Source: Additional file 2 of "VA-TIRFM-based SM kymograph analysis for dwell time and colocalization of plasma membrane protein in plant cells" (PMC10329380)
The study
The authors combine variable-angle total internal reflection fluorescence microscopy (VA-TIRFM), which lights only a thin layer near the coverslip, with kymographs to follow single particles of plasma membrane proteins in living Arabidopsis seedlings, with or without jasmonate.

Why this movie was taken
It is an example of the raw recordings for one of the two proteins studied, the remorin AtREM1.3. Leaf epidermal cells of transgenic seedlings (6 days old in the paper's experiments) express AtREM1.3 tagged with mCherry at its N-terminus, from its native promoter in the corresponding mutant background. Red is mCherry-AtREM1.3; there is one panel and no other marker. The caption names no treatment; it is probably the untreated condition (half-strength MS liquid medium), but this is not certain. The paper gives 150 ms exposure and up to 200 images (up to 30 s) per recording; this file has 100 frames. No clock or scale bar is visible in the frames supplied, and the exact frame interval of this file is not stated.

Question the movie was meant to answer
How is mCherry-AtREM1.3 distributed at the plasma membrane, and how, if at all, does its signal change in position or brightness over time?

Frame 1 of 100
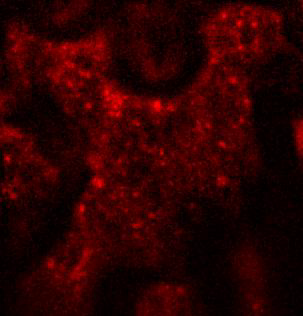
The outer face of leaf epidermal cells is being filmed, where mCherry-AtREM1.3 marks the plasma membrane just beneath the cell wall. Remorins do not span the membrane. In other work, a C-terminal anchor holds them on its cytosolic leaflet, often helped by lipid modification, and coiled-coil oligomerisation together with sterols and anionic lipids gathers them into nanodomains that organise signalling. The N-terminal mCherry should therefore sit on the cytosolic side. The recording asks whether these assemblies stay put, drift, or appear and vanish within seconds, through lateral diffusion, exchange of molecules or membrane traffic.

At the outset AtREM1.3 is unevenly spread: discrete spots of varied brightness stand out from a weaker, continuous membrane signal. The central cell has the lobed outline of a pavement cell, with a deep concave indentation probably occupied by a neighbour's lobe. Some spots are isolated, while others merge into brighter patches along that indentation and in the upper lobes, so a patch may hold several unresolved clusters. The dark bands between cells, and part of the brightness differences, probably reflect membrane curving out of the thin illuminated layer, so they need not mean remorin is absent. One frame cannot show whether any spot is stable or mobile.

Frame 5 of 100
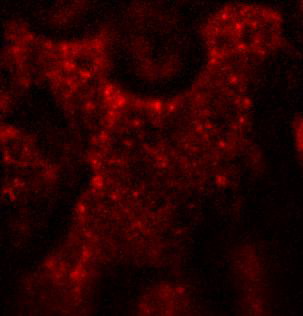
Most of AtREM1.3's brighter assemblies stay anchored over these five frames, probably under a second if frames follow each other at about the 150 ms exposure, but one is moving. The pair at the base of the indentation, the large spot on the cell's left margin and the isolated spots on its right side keep their places. Freely diffusing single molecules would probably have strayed or blurred in this time, so these look like confined clusters. Oligomerisation, lipid packing and perhaps contact with the wall or cortical cytoskeleton could hold them, though none of these is visible here.

In the upper right lobe, a bright cluster slides about half a spot width toward the lobe's base while the spots beside and below it stay still, so this is not movement of the whole cell. It could be a cluster drifting in the membrane or a vesicle just beneath it.

The fainter population is less constant. A small central spot fades by frame 3 while its close neighbour persists, and several weak spots lower in the cell lose contrast. Molecules may be exchanging with the surrounding membrane, but bleaching, noise and compression could produce similar changes in such dim signals, so I would not call this disassembly or endocytosis.

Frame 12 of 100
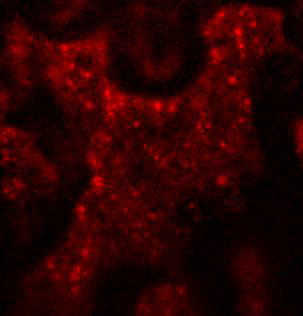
AtREM1.3 carries one cluster along the upper right lobe while its other bright assemblies keep their places, over another seven frames, roughly one second at 150 ms per frame. The moving cluster advances about one more spot width toward the lobe's base. It can be followed from frame to frame at nearly constant brightness, so it travels rather than fading at one site and forming at another. From about frame 10 it lines up with a stationary spot nearer the base, which makes the two look like a short row. Slow drift of an assembly in the membrane or a vesicle just under it would both fit; no cytoskeletal track is labelled.

The large left-margin cluster and the isolated clusters on the right stay fixed, which strengthens the case for confinement there. The weaker member of the indentation pair brightens at frame 6 and again at frames 10 to 11, nearly matching its partner, but each gain lasts only a frame or two, so noise or a brief height change explains it as well as recruitment. Above the left-margin cluster, a compact spot broadens into a diffuse patch by frames 9 to 10 and stays that way, perhaps by local dispersal.

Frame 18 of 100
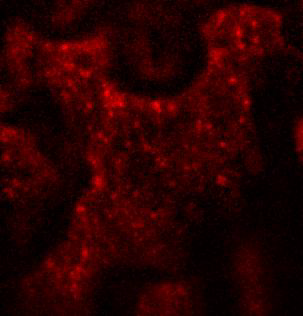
AtREM1.3's mobile cluster in the upper right lobe has now stopped, and the main clusters remain anchored while individual sites gain and lose signal, over roughly another second at 150 ms per frame. The cluster that had travelled toward the lobe's base holds its new position from frame 12 onward, as though it has been captured or confined there, although nothing that could hold it is labelled. A spot at the lower end of the same row fades while the stationary one above it stays. The large left-margin cluster, the isolated right-hand clusters and the brighter member of the indentation pair all hold position. The pair's weaker member stays dimmer from frame 13, so its earlier gain was brief.

The small spot below the indentation drops in place from frame 14, to about half of a short peak at frames 12 to 13, with no visible departure. This could be remorin dispersing, bleaching or membrane moving slightly deeper. At the left shoulder, a vertical string of spots becomes a more compact patch by frames 16 to 17, probably through unequal changes in unresolved neighbouring clusters.

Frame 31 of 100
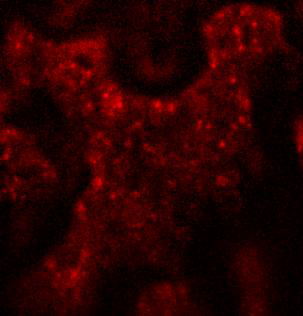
AtREM1.3 continues to combine a fixed framework of clusters with local turnover of signal, now over about two more seconds at 150 ms per frame. The left-margin cluster, the isolated right-hand clusters and the indentation pair keep their places, and the cluster that travelled in the upper right lobe stays parked. Signal is not equally stable: the largest right-hand cluster loses roughly a third of its contrast. The two members of the indentation pair are closer in brightness at frame 31, as the weaker one gains a little and the brighter one declines slightly.

In the upper left lobe, a distinct spot near the cell edge drops within about three frames, between frames 19 and 22, with no visible track away. Neighbouring spots persist, so dispersal of that cluster or loss of its few fluorophores is likelier than a general loss of focus or uniform bleaching. The left-shoulder patch stays put, but its brightest part shifts to include the side nearer the pair by frames 29 to 31, probably through unequal fluctuations in unresolved clusters. At the base of the upper right lobe, a broad patch gives way to a compact spot at the margin; local reclustering or slight membrane tilt could explain this.

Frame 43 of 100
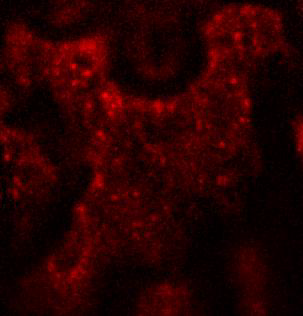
AtREM1.3 keeps its main clusters in place while their content diverges, over nearly two more seconds at 150 ms per frame. At the base of the indentation, the brighter member of the pair loses about a third of its contrast between frames 33 and 37, yet the weaker member beside it holds its level until about frame 42. Such independence over about two spot widths argues against a shared focus or height change and fits loss of remorin or fluorophores from one site, though strong local tilt is still possible. The left-margin cluster and the isolated right-hand clusters have not moved, although the largest of the latter stays dimmer. Just above the left-margin cluster, another spot fades abruptly at about frame 38.

The cluster parked in the upper right lobe moves again, about half a spot width further toward the lobe's base, and becomes dimmer. In the upper left lobe, a third cluster forms below the two that border a persistent dark gap, distinct from about frame 40, with no visible arrival from elsewhere. The left-shoulder patch loses its bias toward the pair by frame 33, so that shift was reversible. In the lower left lobe, a dark gap is wider and clearer by about frame 37; local membrane lifting is as plausible as remorin depletion.

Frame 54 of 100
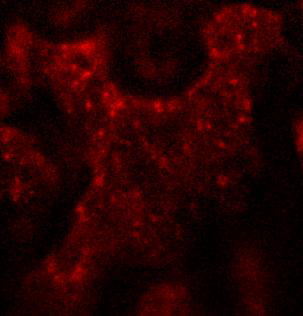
AtREM1.3 refills one of its long-lived sites in place while others lose signal, now about eight seconds into the recording at 150 ms per frame. The brighter member of the indentation pair climbs back from its earlier dip to nearly its starting contrast by frames 52 to 53, then begins to fall, while the weaker member beside it stays dim. A site that loses and regains signal without moving, out of step with its neighbour, fits exchange with the membrane pool better than bleaching, which is one-way, or a shared height change.

The left-margin cluster and the isolated right-hand clusters keep their places, but two right-hand clusters are now clearly dimmer than at the start. The small cluster left of the shoulder patch dips around frame 52 and is bright at frame 54, a change too short and small to separate from noise. The left-shoulder patch stays put, with its brightest part again on the side facing the indentation pair at frame 54. In the upper right lobe, the mobile cluster creeps slightly further toward the lobe's base. Around the upper-left dark gap, the left-hand cluster weakens and the lower one looks elongated at frame 54. Both this gap and the one in the lower left lobe persist.

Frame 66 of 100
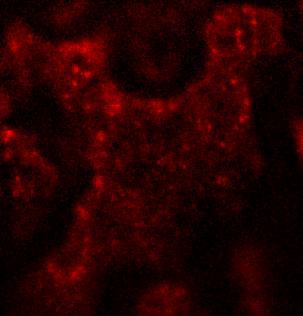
AtREM1.3's main clusters stay anchored, now for about ten seconds in total at 150 ms per frame, while sites lose and regain signal independently. The brighter member of the indentation pair, which had just recovered, falls again to about half its contrast by frame 64. Above the left-margin cluster, a spot dims from frame 56, becomes hard to separate from nearby membrane, then returns by frames 61 to 62 and is compact at frame 66. Reappearance in the same place suggests a persistent site that remorin molecules leave and re-enter, though changing membrane height could also do this.

In the left neighbouring cell, a cluster at the upper edge brightens from about frame 57 and roughly doubles its contrast by frame 64, so signal is being gained as well as lost. The small cluster left of the shoulder patch fades after frame 56 and leaves a diffuse remnant. In the upper right lobe, the mobile cluster moves back by about two thirds of a spot width and sharpens there, so its movement is not strictly one-way. The left-hand cluster bordering the upper-left gap has crept slightly inward, and the three clusters there separate clearly again. Small spots in the central cell's lower half keep fading, partly through bleaching.

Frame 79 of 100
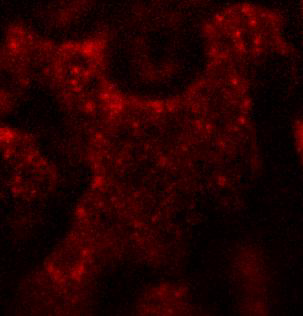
AtREM1.3 keeps its clusters anchored, now for nearly twelve seconds in total at 150 ms per frame, while neighbouring sites gain and lose signal independently. The small cluster left of the shoulder patch, a diffuse remnant at frame 66, is compact again by frame 68 and remains so through frame 79, though weaker than at the start. This return to the same place supports the idea of a persistent site that remorin refills. The spot above the left-margin cluster does the opposite: it holds until about frame 73, then fades in place to a weak remnant. Such opposite changes a short distance apart do not fit uniform bleaching or a whole-cell focus shift, though local membrane tilt remains possible.

Below the upper-left gap, the upper two clusters nearly merge around frame 70, separate again by frame 73, and are weaker at frame 79. Their positions barely change, so unequal fluctuation is likelier than fusion. The cluster that moved in the upper right lobe is parked again, which makes its behaviour a series of moves and pauses. The left-margin cluster, indentation pair and isolated right-hand clusters stay put.

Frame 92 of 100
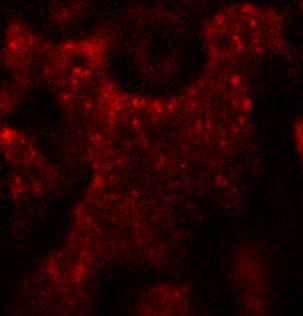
AtREM1.3 still occupies much of the same framework, now for nearly fourteen seconds in total at 150 ms per frame, but one assembly forms, one disappears and one moves. Along the base of the indentation, between the shoulder patch and the long-lived pair, a weak stretch of membrane brightens from about frame 86 into a distinct spot by frame 92. No spot is seen travelling there and the pair stays put, so local recruitment or tighter packing is likelier than transport, though slight membrane movement toward the coverslip cannot be excluded. Below the left-margin cluster, a long-lived spot on the cell edge fades into the surrounding membrane by about frame 85.

In the upper right lobe, the mobile cluster leaves its resting place from about frame 88 and advances almost one spot width toward the lobe's base, closing on the stationary cluster there. The shoulder patch spreads from a compact core into a longer, more diffuse patch by frames 88 to 92. Two isolated right-hand clusters are brighter than at frame 79, so bleaching alone does not govern their signal and their earlier dimming was at least partly reversible.

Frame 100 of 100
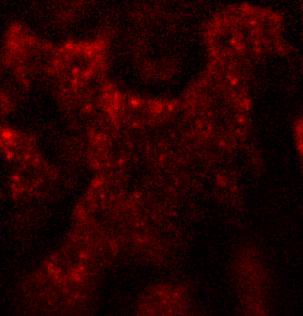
AtREM1.3 ends the recording with its main clusters still anchored, about fifteen seconds after the start at 150 ms per frame, and with one cluster still on the move. The assembly that appeared at the base of the indentation is still there and is brighter at frame 100, beside the unmoved pair, so it is more than single-frame flicker. Just below it, a compact spot holds until about frame 96, then fades in place to a faint trace. In the left neighbouring cell, a spot beneath the bright upper-edge cluster becomes clear again over frames 98 to 100, close to a site that was bright early in the movie and has flickered since, so it looks like a refilled site. In the upper right lobe, the mobile cluster moves on toward the stationary one, now about three spot widths from where it began.

Overall, the movie shows long-lived, confined clusters whose content fluctuates site by site, with at least one assembly that travels in moves and pauses. Exchange with the weaker membrane pool probably contributes, but bleaching, noise and small changes in membrane height cannot be fully separated from it here. No endocytosis is demonstrated, the cause of the movement is unknown, and without a comparison the movie says nothing about jasmonate.

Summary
AtREM1.3 forms long-lived clusters at the plasma membrane of leaf epidermal cells, within a weaker, continuous membrane pool. In other work, remorins attach to the cytosolic leaflet and gather into sterol- and PI4P-dependent nanodomains (PMC5536944), and REM1.3 nanodomains in Arabidopsis hypocotyl cells are highly stable (PMC6601011). Times here assume 150 ms per frame. From 0 to about 15 s, the left-margin cluster, the indentation pair and the isolated right-hand clusters hold position. The left-margin cluster loses about a quarter of its contrast and two right-hand clusters about half, while a cluster in the left neighbouring cell more than doubles.

One bright cluster in the upper right lobe does move. It slides about one and a half spot widths toward the lobe's base in the first 1.7 s, pauses, shifts forward and back, and advances again after about 13 s, ending about three spot widths from its start while its neighbours stay still.

Other sites change in place. The brighter member of the indentation pair dims by about 5.5 s, recovers near 7.8 s and falls again by 9.5 s, out of step with its partner. A new assembly appears at the base of the indentation by about 13.7 s and is brighter at the end. Many small spots in the central cell's lower half fade. Exchange with the membrane pool probably contributes, alongside bleaching, noise and changes in membrane height.

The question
The movie answers the question partly. Distribution is clear: AtREM1.3 is uneven from frame 1, with discrete clusters, merged patches and weaker membrane signal, although membrane curving out of the illuminated layer exaggerates some contrast. Position is also fairly clear: the largest clusters stay at the same sites, and about half of the 40 most distinct spots at the start still have a spot in the same place at the end, far more than chance. The moving cluster (frames 1–12, 33–43, 56–61 and 88–100) shows that immobility is not universal. Brightness changes locally in both directions, as in the brighter member of the pair (frames 33–64) and the new assembly (frames 86–100), against an overall dimming of about 13%. The cause of these changes, molecular dwell times and any jasmonate effect remain unresolved.

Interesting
1. One cluster in the upper right lobe travels in moves and pauses among fixed neighbours. I am confident of the movement, but not of its nature: a drifting nanodomain, one passed between confinement zones, or a vesicle just under the membrane would all fit. A vesicle marker, labelled microtubules and actin, and a cytoskeletal drug would separate these.

2. The brighter member of the indentation pair loses and regains much of its signal in place, independently of its partner. A lasting scaffold may recapture remorin. I am fairly sure of the recurrence, but unsure of the cause. A second, inert membrane marker would control for height, and single-molecule tracking or FRAP would test exchange.

3. Clusters border a dark gap in the upper left lobe that is present from frame 1 to frame 100. It could be a remorin-poor domain or locally lifted membrane. I am fairly sure that it persists, but not of its nature. Varying the illumination angle alongside a lipid dye would separate height from composition.

